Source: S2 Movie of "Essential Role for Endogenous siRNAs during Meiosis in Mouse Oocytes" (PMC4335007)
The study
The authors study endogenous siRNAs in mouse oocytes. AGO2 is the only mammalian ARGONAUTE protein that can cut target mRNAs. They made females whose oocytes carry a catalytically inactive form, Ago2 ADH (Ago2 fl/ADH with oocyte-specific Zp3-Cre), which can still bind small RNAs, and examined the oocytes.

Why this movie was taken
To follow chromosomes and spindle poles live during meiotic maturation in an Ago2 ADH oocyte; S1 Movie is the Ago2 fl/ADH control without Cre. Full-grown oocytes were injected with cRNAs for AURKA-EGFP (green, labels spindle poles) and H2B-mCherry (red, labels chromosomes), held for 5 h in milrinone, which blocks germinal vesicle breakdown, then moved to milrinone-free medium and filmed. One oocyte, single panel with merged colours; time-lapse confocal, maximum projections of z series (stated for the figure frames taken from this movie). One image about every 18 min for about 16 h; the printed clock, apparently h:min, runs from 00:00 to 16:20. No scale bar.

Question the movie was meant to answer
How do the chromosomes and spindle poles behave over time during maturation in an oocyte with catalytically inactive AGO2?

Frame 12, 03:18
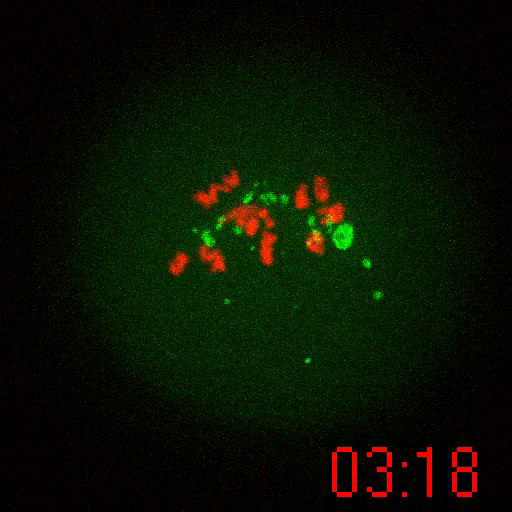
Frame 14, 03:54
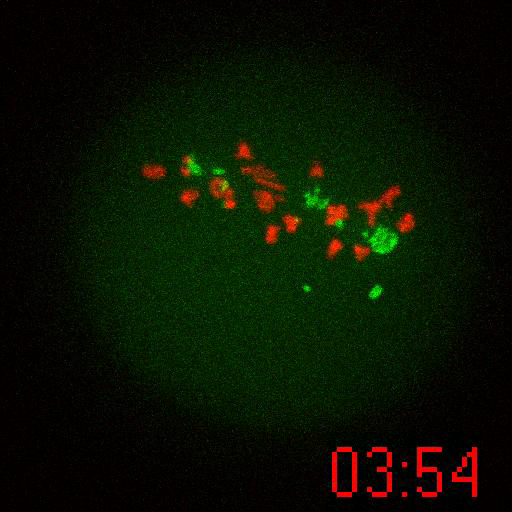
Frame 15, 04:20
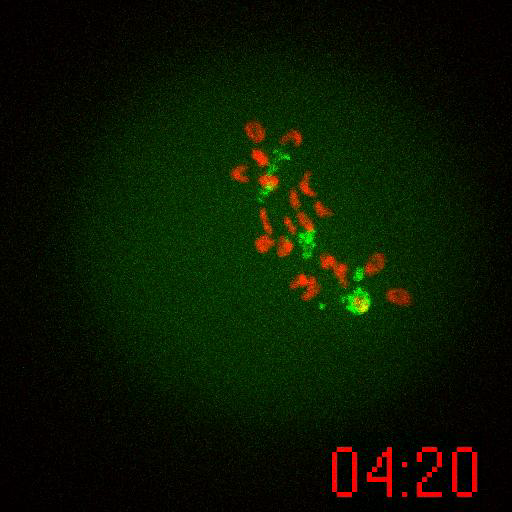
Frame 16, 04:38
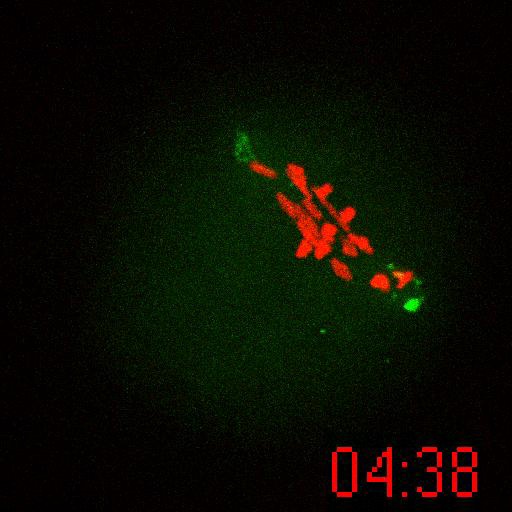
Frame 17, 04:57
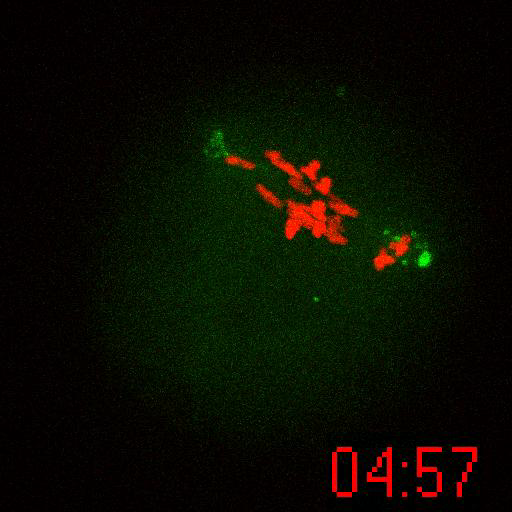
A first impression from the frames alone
The array over-elongates before it has poles, with bivalents thrown beyond the MTOCs, then inverts into a bipolar order within one interval. Seen: from 02:42 to 03:54 bivalents spread along one axis over most of the cell width, while AURKA clusters lie inside the array and some bivalents lie outside the end clusters. At 04:20 chromatin still reaches beyond the AURKA groups. By 04:38 the order is reversed: AURKA groups form the ends and most bivalents lie between them. Known: in normal mouse oocytes chromosomes usually form a belt around a compact microtubule ball before the poles separate. Inference: outward sliding or chromosome-arm ejection acts too strongly before MTOCs are sorted, so the defect starts before kinetochore alignment. This places the primary fault in early force balance (for example kinesin-5 against HSET or dynein) and not in congression alone.

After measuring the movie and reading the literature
Egg chromosomes gather, then stretch out too early
In both filmed mouse eggs lacking AGO2's cutting activity (2 of 2, against 0 of 1 control), chromosomes first sat in a compact group and then spread along a line across most of the cell before two poles were visible, which the authors largely report, while the sudden swap of chromosomes and poles was seen in only one egg, exactly where the recording changes.

Three points go against the original finding. The sudden inversion is in 1 of 2 mutant movies, exactly where the recording changes. Bivalents outside the MTOCs also occur in the control. And live tubulin, 3D order, motor levels and rescue, which the mechanism needs, cannot be tested from these files.

What survives is early elongation, in 2 of 2 mutant oocytes and 0 of 1 control. The S2 chromatin axis grows from 103 to 268 px between 02:42 and 03:54, its caliper reaching about three quarters of oocyte width. S3 reaches 276 px at 03:36; S1 stays within 96-156 px in frames 4-20. The result holds at three thresholds apart from one speck outlier. AURKA foci spread with the chromosomes, before two poles are visible.

Timing adds a correction. Using condensation as a proxy for nuclear breakdown, chromosomes are first compact (about 105-125 px) for roughly 36 min in S2 and over an hour in S3, then extend, peaking about 2 h and nearly 3 h after condensation. This qualifies the paper's 'instead of forming a sphere', and argues against simple skipping of the ball stage.

The inside-out order is modest: 7-27% of chromatin beyond the end AURKA groups in S2 frames 12-15, at most 13% in S3 frames 8-21, but 15-64% in the control on a poorly defined axis (pictures). It is not a mutant signature.

At frames 15-16 the MTOC fraction inside the chromatin hull falls 0.96 to 0.14, while oocyte outline area falls 28%, cytoplasm dims 35% and noise rises. The size change lasts and the other movies show no such step. A 26-min clock gap just before, in all three movies, suggests a restart. A shifted z stack is simplest; a different oocyte cannot be excluded. S3 shows no abrupt inversion.

The authors already report early scatter of chromosomes and MTOCs and a long spindle (Fig 3H), and leave the mechanism open. The nearest other paper, HSET overexpression, produces pole-to-pole scatter 1.5 h after breakdown through proposed excess sliding. Microtubule genes are enriched among up-regulated transcripts, which permits a force-balance cause without identifying a motor. Fixed spindles with stray bundles fit weak clustering as well.

Verdict, for these two mutant oocytes: elongation before visible poles is seen and already in the paper; the inversion is confounded; the force-balance cause is plausible but untested. What remains new is small: numbers for the elongation, the brief compact stage, and a caution against comparing S2 before and after 04:20-04:38.

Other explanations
1. Failure to hold chromosomes and MTOCs together (weak clustering or crosslinking) rather than excess sliding: about 35%. For: both scatter together after an initially compact stage; stray bundles in fixed cells. Against: strongly uniaxial spread in S2 (aspect above 3).
2. Chromosome-arm ejection as prime mover: 5-10%. For: bivalents outside end MTOCs in S2. Against: also in control; MTOCs move outward too.
3. Projection artefact: below 5% for length, since projection cannot lengthen an array; a serious, untested rival for the chromosome/MTOC order.
4. Genuine rapid inversion: about 20%. For: similar axis (-52 to -44 degrees), stretched rod-like chromosomes in frame 16. Against: simultaneous lasting step in oocyte size, brightness and noise; not in S3.
5. Different oocyte from frame 16: 15-20%, a subset of the recording explanation. For: smaller outline, changed MTOCs. Against: similar axis, and Fig 3G-L presents both parts as one series. No identity landmark settles it.
6. AURKA-EGFP overexpression alone: unlikely, since S1 carries the same construct; dose per oocyte unknown.
7. Oocyte-to-oocyte variation with a single control filmed: cannot be excluded from the movies; the paper's text reports the difference over 3 experiments with at least 10 oocytes per group, without plotting it.

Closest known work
Nearest: PMC4335007 (opened, source). Same oocytes, same early scatter of chromosomes and MTOCs and long spindle. What is left: numbers for the elongation, and that a compact array precedes it in 2 of 2 mutant movies, whereas the text says 'instead of forming a sphere'.
PMC5797964 (opened, passages; HSET overexpression): chromosomes scattered pole to pole along extended spindles at NEBD+1h30, ball stage skipped, increased sliding proposed, later misalignment. Same: early elongation and scatter. Differs: engineered HSET; poles form early; here a compact chromosome stage exists first and end AURKA groups are not yet poles.
PMC4501430 (opened, passages): normal MTOC fragmentation, KIF11 separation after NEBD, control belt from about 2 h after NEBD.
PMC6168266 (opened, passages; PLK4 overexpression): bipolar axis on average 45 min earlier; different cause.
PMC13399003 (opened, passages; review): Dicer, Dicer-O and Ago2 losses share spindle defects; putative endo-siRNA targets enriched for microtubule organisation and dynamics.
PMC7253481 (opened, keywords gave no match) and PMC12457643 (listing only): PRC1 and KIF11 in bipolarisation, not used as evidence.

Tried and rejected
Step statistics on cytoplasm, oocyte area and noise in all three movies found one dominant break, S2 frames 15-16; a check printed S2 fully but was cut off for the other movies. Maximum-projection simulation: fewer contributing slices raise variance/mean, so a shifted z stack could explain the noise step, but this does not exclude another oocyte. Outline at five thresholds: size step persists. Elongation at three red thresholds: robust. My earlier 'no ball stage' reading was rejected after checks showed compact chromosomes first in both mutants; chromosomes alone cannot show whether a microtubule ball formed. Chromatin-beyond-MTOC score uses a weak axis in the round control and only shows the feature is not mutant-specific. Automated bivalent counts merge touching chromosomes and are not used. Per-bivalent tracking, 3D order, tubulin and motor tests are not possible from these files.

